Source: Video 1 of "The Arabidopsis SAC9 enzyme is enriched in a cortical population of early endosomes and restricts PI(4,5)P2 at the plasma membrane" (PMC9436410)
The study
The authors examine SAC9, a putative phosphoinositide phosphatase of Arabidopsis thaliana. They use live imaging of fluorescent fusions, lipid biosensors and mutants to ask where the protein is in the cell and what it does for membrane lipids and endocytic trafficking.

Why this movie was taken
It is part of the basic description of where SAC9 is in living cells. SAC9 is tagged with the yellow fluorescent protein mCITRINE (mCIT-SAC9), so brightness reports the tagged protein; no other marker is named. The text describes the fusion as driven by the SAC9 native promoter in sac9-3 mutant plants, and cites the movie when discussing root epidermal cells viewed in a focal plane close to the plasma membrane; the caption itself does not state tissue, plane or genotype. No drug treatment is mentioned. Single panel, spinning disk confocal, 1 s per frame; the printed clock runs from 00:00 to 01:12, read here as minutes and seconds. A scale bar is drawn but its length is not given.

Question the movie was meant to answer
How is mCIT-SAC9 distributed in this part of the cell, and does its distribution change over time?

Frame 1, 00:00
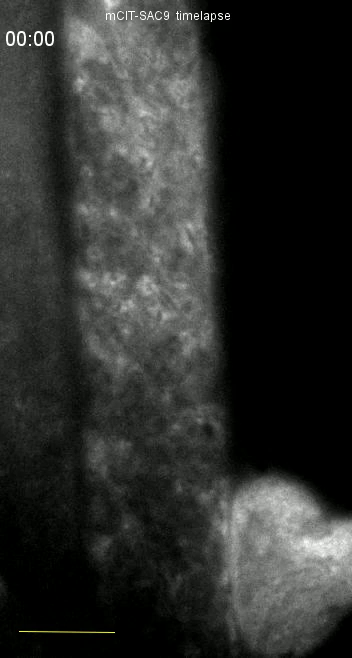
A long epidermal cell, probably of the root, carries mCIT-SAC9 in the thin layer of cytoplasm pressed against its plasma membrane. In plant cells generally, this layer is crowded with ER, actin, Golgi and endosomes squeezed between membrane and vacuole, and myosin-driven streaming keeps it moving. The plasma membrane is rich in PI4P and PI(4,5)P2, and PI(4,5)P2 helps recruit the clathrin endocytic machinery. Vesicles then have to lose that lipid as they move inward, so where a putative phosphoinositide phosphatase such as SAC9 sits, and for how long, bears on which membrane pool it could act on.

At the start, SAC9 is neither evenly spread nor confined to a smooth membrane sheet. A diffuse cytoplasmic haze carries brighter spots, short streaks and a few small ring-like shapes, which cluster in patches separated by dimmer areas. The dim areas are probably organelles or vacuole that exclude the protein, and the weaker signal toward the lower part of the cell may only reflect a tilted focal plane. The spots could be SAC9 on endosomes or cortical membrane sites, or cytosol packed between organelles; one frame cannot separate these. A rounded neighbouring cell, of uncertain type, is brighter and more uniform. Whether the spots stay put, travel or vanish within seconds is what the series can test.

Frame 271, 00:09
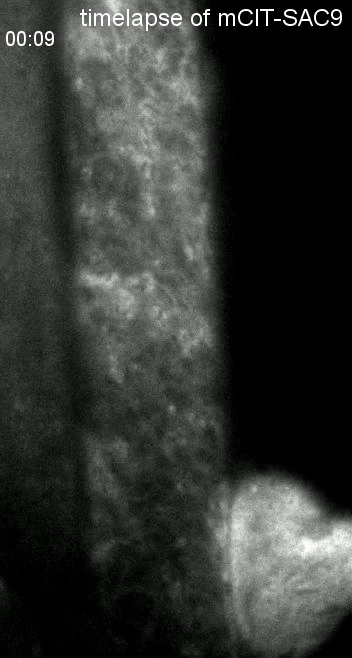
SAC9's distribution changes on several timescales at once. About half of the fine spots have lost their place a second later, partly because they are near the noise, yet the broad pattern holds for all nine seconds: the bright mid-cell patch and the dim rounded area above it stay in place. The patches are therefore probably lasting regions of thicker or organelle-rich cytoplasm, through which SAC9-bearing material moves or exchanges. A few small spots do not join in this turnover. One just beneath the dim area and one at the inner edge near the upper end can be followed through every second, as would fit tethered membrane sites or stalled endosomes, though neither membrane is marked.

Some of the mobile material is arranged lengthwise. By 00:01–00:02 a thin strand runs down from the cell's upper end, and a row of spots beside the dim area has become more continuous; it is still there at 00:09. Such alignment would fit transport or cytoplasm along actin cables, though actin is not labelled. The paired streaks near the outer edge change shape but last several seconds.

The rounded neighbour keeps its outline while its internal texture shifts. Both cells brighten together by roughly 5–15% in the first four seconds; a rise shared by two separate cells points to focus or illumination settling rather than SAC9 recruitment.

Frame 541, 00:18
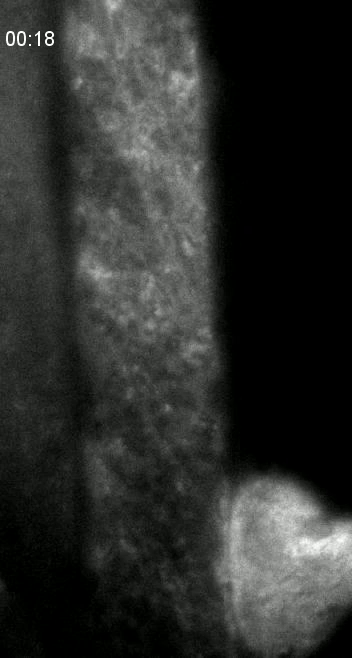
SAC9's patches are now being reshaped, over roughly ten seconds, while the broad layout of the cell stays recognisable. The lengthwise row beside the dim area narrows to a strand ending in a bright spot, clearest around 00:12. That end spot had kept nearly the same place since about 00:02; it weakens at 00:15. A thin line then refills the same border at 00:16–00:17 and softens again by 00:18, so the course is reused even though the material on it comes and goes. The mid-cell band shortens toward the inner side of the cell and the patch beneath it breaks into separate spots, while a cluster near the upper outer edge brightens.

Losses in one place and gains in another suggest redistribution within the cortical cytoplasm, probably by streaming and organelle movement. The mid-cell region as a whole also loses about a sixth of its signal, against some 6% in the rounded neighbour, so bleaching or material leaving the thin focal plane adds to the local losses.

The paired streaks near the outer edge persist, flanking a dark slit; perhaps they are cytoplasm or membrane around a slow, elongated organelle that excludes SAC9. The spot beneath the dim area also holds. A row-end spot lasting over ten seconds would fit a membrane-associated site, but crowding of cytosol at the end of a channel is not excluded.

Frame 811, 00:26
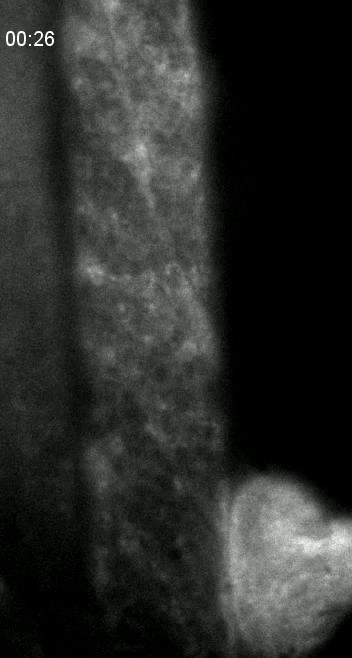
SAC9-bearing cytoplasm is being drawn into strands in the upper half of the cell. Around 00:19–00:21 a narrow strand sharpens beside the dim rounded area, on the same border as before. By 00:24–00:26 it is a brighter wedge tapering down the cell, while the haze beyond its tip thins. Streaming along an actin cable, or cytosol squeezed between two bulky organelles, could produce this; its repeated use of one place suggests a lasting channel or boundary.

The mid-cell patch stays anchored at the inner side, and a thin, beaded bridge from it becomes clearer across the cell, with a small ring on it at 00:25, possibly cytoplasm around an organelle. Beyond the bridge a straight streak appears near the outer edge by 00:25–00:26. The paired streaks lose their form after about 00:21, so their slit was transient too.

The small spot just beneath the dim area has now barely moved for 26 seconds while its surroundings were remade several times, and so has the one at the inner edge near the upper end. A further spot at the outer edge, level with the wedge, has held since about 00:16. Such endurance fits tethered membrane sites or stalled endosomes better than drifting cytosol, though without a membrane or endosome marker their identity remains open.

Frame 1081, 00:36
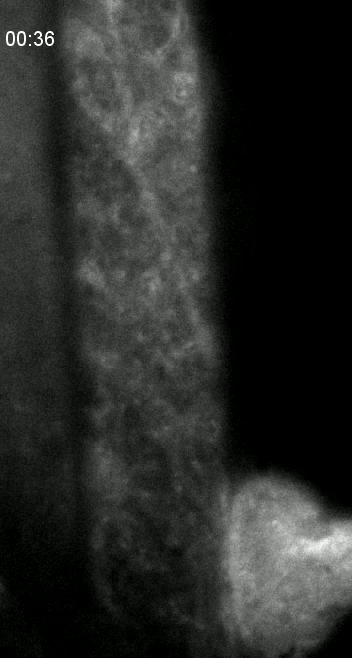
SAC9-bearing cytoplasm is now organised along one long oblique track. The wedge beside the dim area extends into a thin, nearly straight strand that by 00:31–00:34 reaches the mid-cell bridge and lines up with the streak beyond it, toward the outer edge. Since that lower streak was there first, and the gap fills within a second or two, the strand was probably not built by growth from the wedge's tip alone; material more likely filled or came into focus along an existing path. Its length and straightness favour a cytoplasmic strand along an actin bundle over cytosol merely trapped between two organelles. By 00:36 it is less sharp but keeps its course.

Near the upper end, material from the outer-edge cluster draws out into a streak from 00:30–00:31 and its bright part shifts along the edge toward the cell's end, about a third of the cell's width in five seconds, thinning to a thread by 00:34–00:35. Directed movement of this kind is what streaming would give, though successive parts coming into focus could mimic it. Spots at the cluster's old place stay behind and form a small ring by 00:36. The inner mid-cell patch dims but holds its place, while the bridge breaks into separate spots. The long-lived spots beneath the dim area, at the inner edge and at the outer edge all persist.

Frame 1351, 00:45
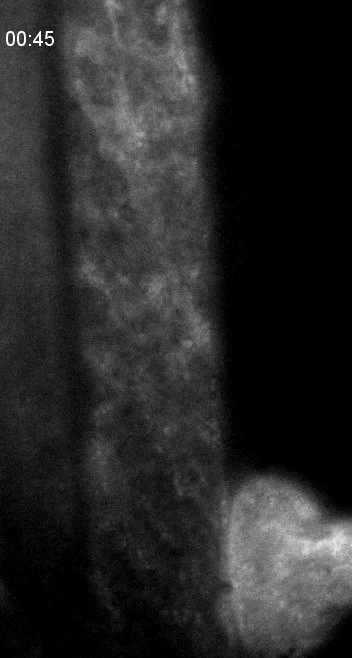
The long oblique track comes apart within about eight seconds, so SAC9-bearing cytoplasm occupies this route only for a time. The strand is sharpest and most continuous at 00:37. By 00:38 it has thinned beyond the wedge, and it partly returns at 00:40–00:41, now lying a little nearer the inner side of the cell. It then shortens to a beaded tail by 00:43 and is hardly traceable at 00:45. Its lower streak lasts longer, forking near the outer edge around 00:43 before becoming a patch of spots. This piecemeal, shifting loss fits cytoplasm draining from the path or an actin bundle swinging out of focus, more than one thread retracting.

The wedge base stays rich in SAC9, with a bright site at nearly the same place in most frames. The small outer-edge spot dims after about 00:39 but stays traceable, creeping slightly along the edge. Both could be tethered membrane sites, though the first may be crowded cytosol. Higher up, the outer-edge cluster brightens until about 00:42, then spreads along the edge toward the cell's upper end, repeating the course taken around 00:31–00:34.

The cell as a whole has dimmed: its upper and middle parts have lost 30–40% of their signal since the early peak, against about 15% in the rounded neighbour. Bleaching and cytoplasm leaving the focal plane are likelier causes than loss of SAC9, but they make local fading harder to read.

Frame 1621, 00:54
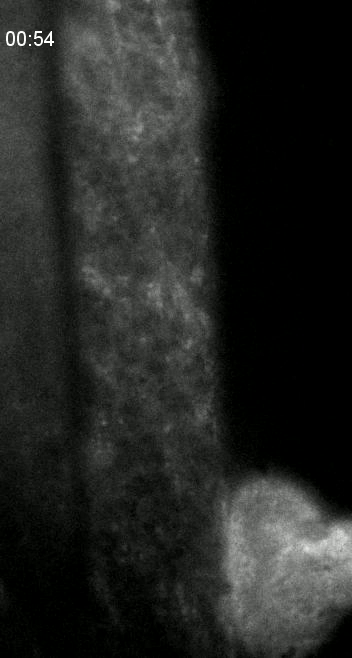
SAC9-bearing cytoplasm reaches only faintly into the oblique path and then withdraws. Around 00:46 the wedge lengthens into a weak, broad tail, far less distinct than the earlier strand, pointing toward the outer-edge patch; that patch sharpens into two or three roughly parallel streaks by 00:48–00:50. The tail may mean that an underlying path, perhaps an actin bundle, outlasts the material visible on it, but at this contrast the border of the cytoplasm alone could explain it. A short pointed tip is still there at 00:51; by 00:52 the wedge has shrunk to a blunt, hazy border. Above it, a straight strand from the cell's upper end to the wedge base stands out at 00:50–00:52, like the one seen there in the first seconds.

The bright site at the wedge base stays within a small area while the wedge around it recedes. This weakens the idea that it is only crowded cytosol, though its changing shape suggests a cluster rather than one spot. The outer-edge spot brightens again at 00:46 and holds to 00:54, so it has now been followed for nearly 40 seconds; the spot beneath the dim area has lasted 54 seconds. The inner-edge spot near the upper end, in place since the start, fades out around 00:48. Anchored sites or stalled endosomes therefore probably coexist with mobile SAC9, and each can last tens of seconds. The inner mid-cell patch also holds, while the cell's slow overall dimming continues.

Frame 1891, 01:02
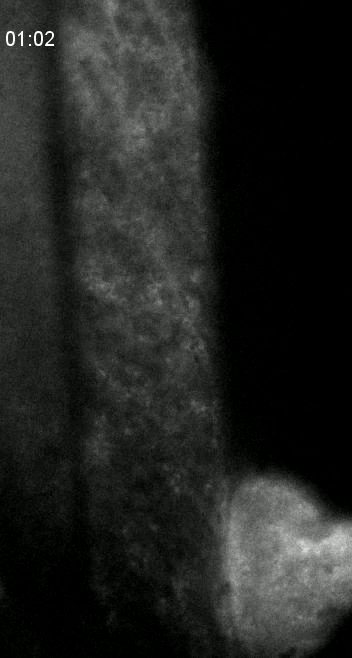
SAC9-bearing cytoplasm opens a second oblique path, from the cell's inner edge toward the outer part of the mid-cell bridge. At 00:54–00:55 it is only a diffuse patch at the inner edge. By 00:57 one side of the patch sharpens into a slanting border, while a streak extends upward from the outer part of the bridge. The two are nearly joined by 01:00, then the connection softens into a broad band by 01:02. Because both ends brighten before the middle fills, cytoplasm probably spread along a shared actin path or between organelles, rather than one thread growing across; a slight focus shift could also contribute.

The small spot beneath the dim area, nearly still for 55 seconds, loses its clear identity after 00:55, just as the new patch fills in around it; it may have dispersed, moved, or merely been outshone. The outer-edge spot is still traceable. The wedge-base cluster stays in its small area but becomes hazier, and the inner mid-cell patch loses its sharp streak from about 01:00 without moving. Low in the cell, a small cluster barely moves from 00:57 to 01:02, so stationary SAC9-rich sites are not limited to the upper half. Small rings near the outer edge at 01:02 may be cytoplasm around organelles that exclude SAC9.

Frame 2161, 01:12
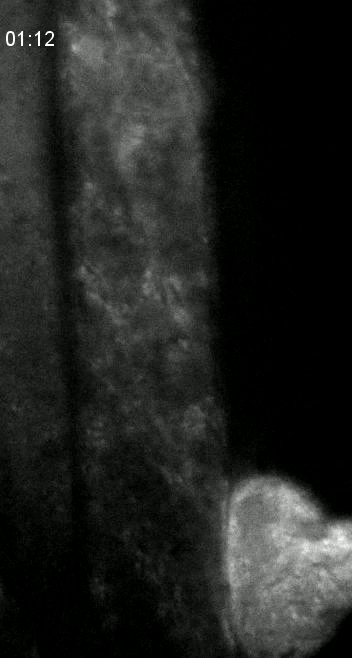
SAC9-bearing cytoplasm returns to a long oblique route from the wedge base. The second path's arm to the inner edge breaks into spots by about 01:06. At 01:07–01:11 a strand again runs from the wedge-base cluster down to the mid-cell bridge, almost parallel to the first track but about a tenth of the cell's width nearer the inner side. Its lower part follows the limb of the second path, so cytoplasm seems to have switched its upper connection while reusing the lower one, as it might along a slowly shifting actin bundle.

The outer part of the bridge resolves into short, nearly parallel streaks with dark slits between them by 01:07–01:09, probably cytoplasm between elongated organelles. The inner mid-cell patch extends into a beaded strand, clearest at 01:10. The rounded neighbour's rim and its boundary with the long cell sharpen abruptly at 01:07, and the neighbour brightens, so a small focus shift probably helped reveal the new detail, including the strand. The neighbour's darker interior is perhaps vacuole or an organelle excluding SAC9.

The wedge-base cluster elongates by 01:12, weakening the case for one tethered site, while the small cluster low in the cell stays put. Over 72 seconds the long cell has lost nearly half its peak signal, so slow recruitment or loss of SAC9 cannot be judged. Within that decline mCIT-SAC9 remains a haze with mobile spots, recurring strands and a few slow sites; whether those are endosomes or plasma-membrane contacts needs a second marker.

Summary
In this long epidermal cell, mCIT-SAC9 lies in the thin cytoplasm between plasma membrane and vacuole, as a haze with spots, streaks and small rings. Much of the fine detail rearranges within one or two seconds (00:00–00:09) and patches change shape over about ten (by 00:18), while the broad layout lasts much longer. SAC9-bearing cytoplasm repeatedly lines up along an oblique path: it extends by 00:31–00:37, breaks up by 00:45, and forms again at 01:07–01:11, about a tenth of the cell's width nearer the inner side. A second path from the inner edge forms around 00:57–01:00 and loses its upper arm by 01:06. Streaming along actin bundles probably drives this, since myosin-driven streaming is well known in plant cells, but actin is unlabelled. Other features hardly move: the inner mid-cell patch keeps its place throughout, and several small spots hold nearly still for 40–55 seconds. The long cell dims steadily, to about half its early peak, while its rounded neighbour loses about a fifth before brightening again at 01:07. Bleaching and focus probably contribute, so this is not evidence that SAC9 is lost.

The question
The movie answers partly. Near the plasma membrane, mCIT-SAC9 is uneven: haze, small spots and strands, not a smooth membrane sheet (00:00, 00:18). Its distribution clearly changes, as the oblique strand at 00:36, its absence at 00:54 and its return at 01:10 show. Local enrichment can nevertheless outlast the fine pattern, in the inner mid-cell patch (00:00 to 01:12) and in single spots, such as the one beneath the dim area (00:00 to 00:55). SAC9 here therefore behaves as a mixture of mobile and near-stationary material. The movie does not show whether the spots are endosomes, plasma-membrane contacts or crowded cytosol, nor whether SAC9 itself binds and leaves or is carried along. Without a second marker, and with the dimming and a focus change at 01:07, lifetimes remain uncertain.

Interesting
1. A few small spots stay nearly still for tens of seconds amid flowing cytoplasm: beneath the dim area (00:00–00:55), at the inner edge near the upper end (00:00–00:48) and at the outer edge, creeping slightly (00:16 to about 01:00). They could be tethered endosomes or membrane sites where SAC9 meets its lipids. I am confident they persist, but not what they are. Two-colour TIRF with clathrin, early-endosome and PI(4,5)P2 markers, plus photobleaching recovery, would test identity and exchange.

2. The oblique path empties and later refills along a nearly parallel course (00:31–00:45, then 01:07–01:11). An actin bundle may outlast, and slowly shift beneath, the cytoplasm visible on it. I am fairly sure of the second strand, although refocusing may have helped reveal it, and less sure of the cause. Imaging SAC9 with an actin marker, then adding latrunculin B, would test it.

3. The inner mid-cell patch stays put for 72 seconds while its shape changes. It could be an anchored organelle cluster, such as ER or endosomes, or simply thicker cytoplasm. Co-imaging free cytosolic protein with ER or endosome markers would separate these.

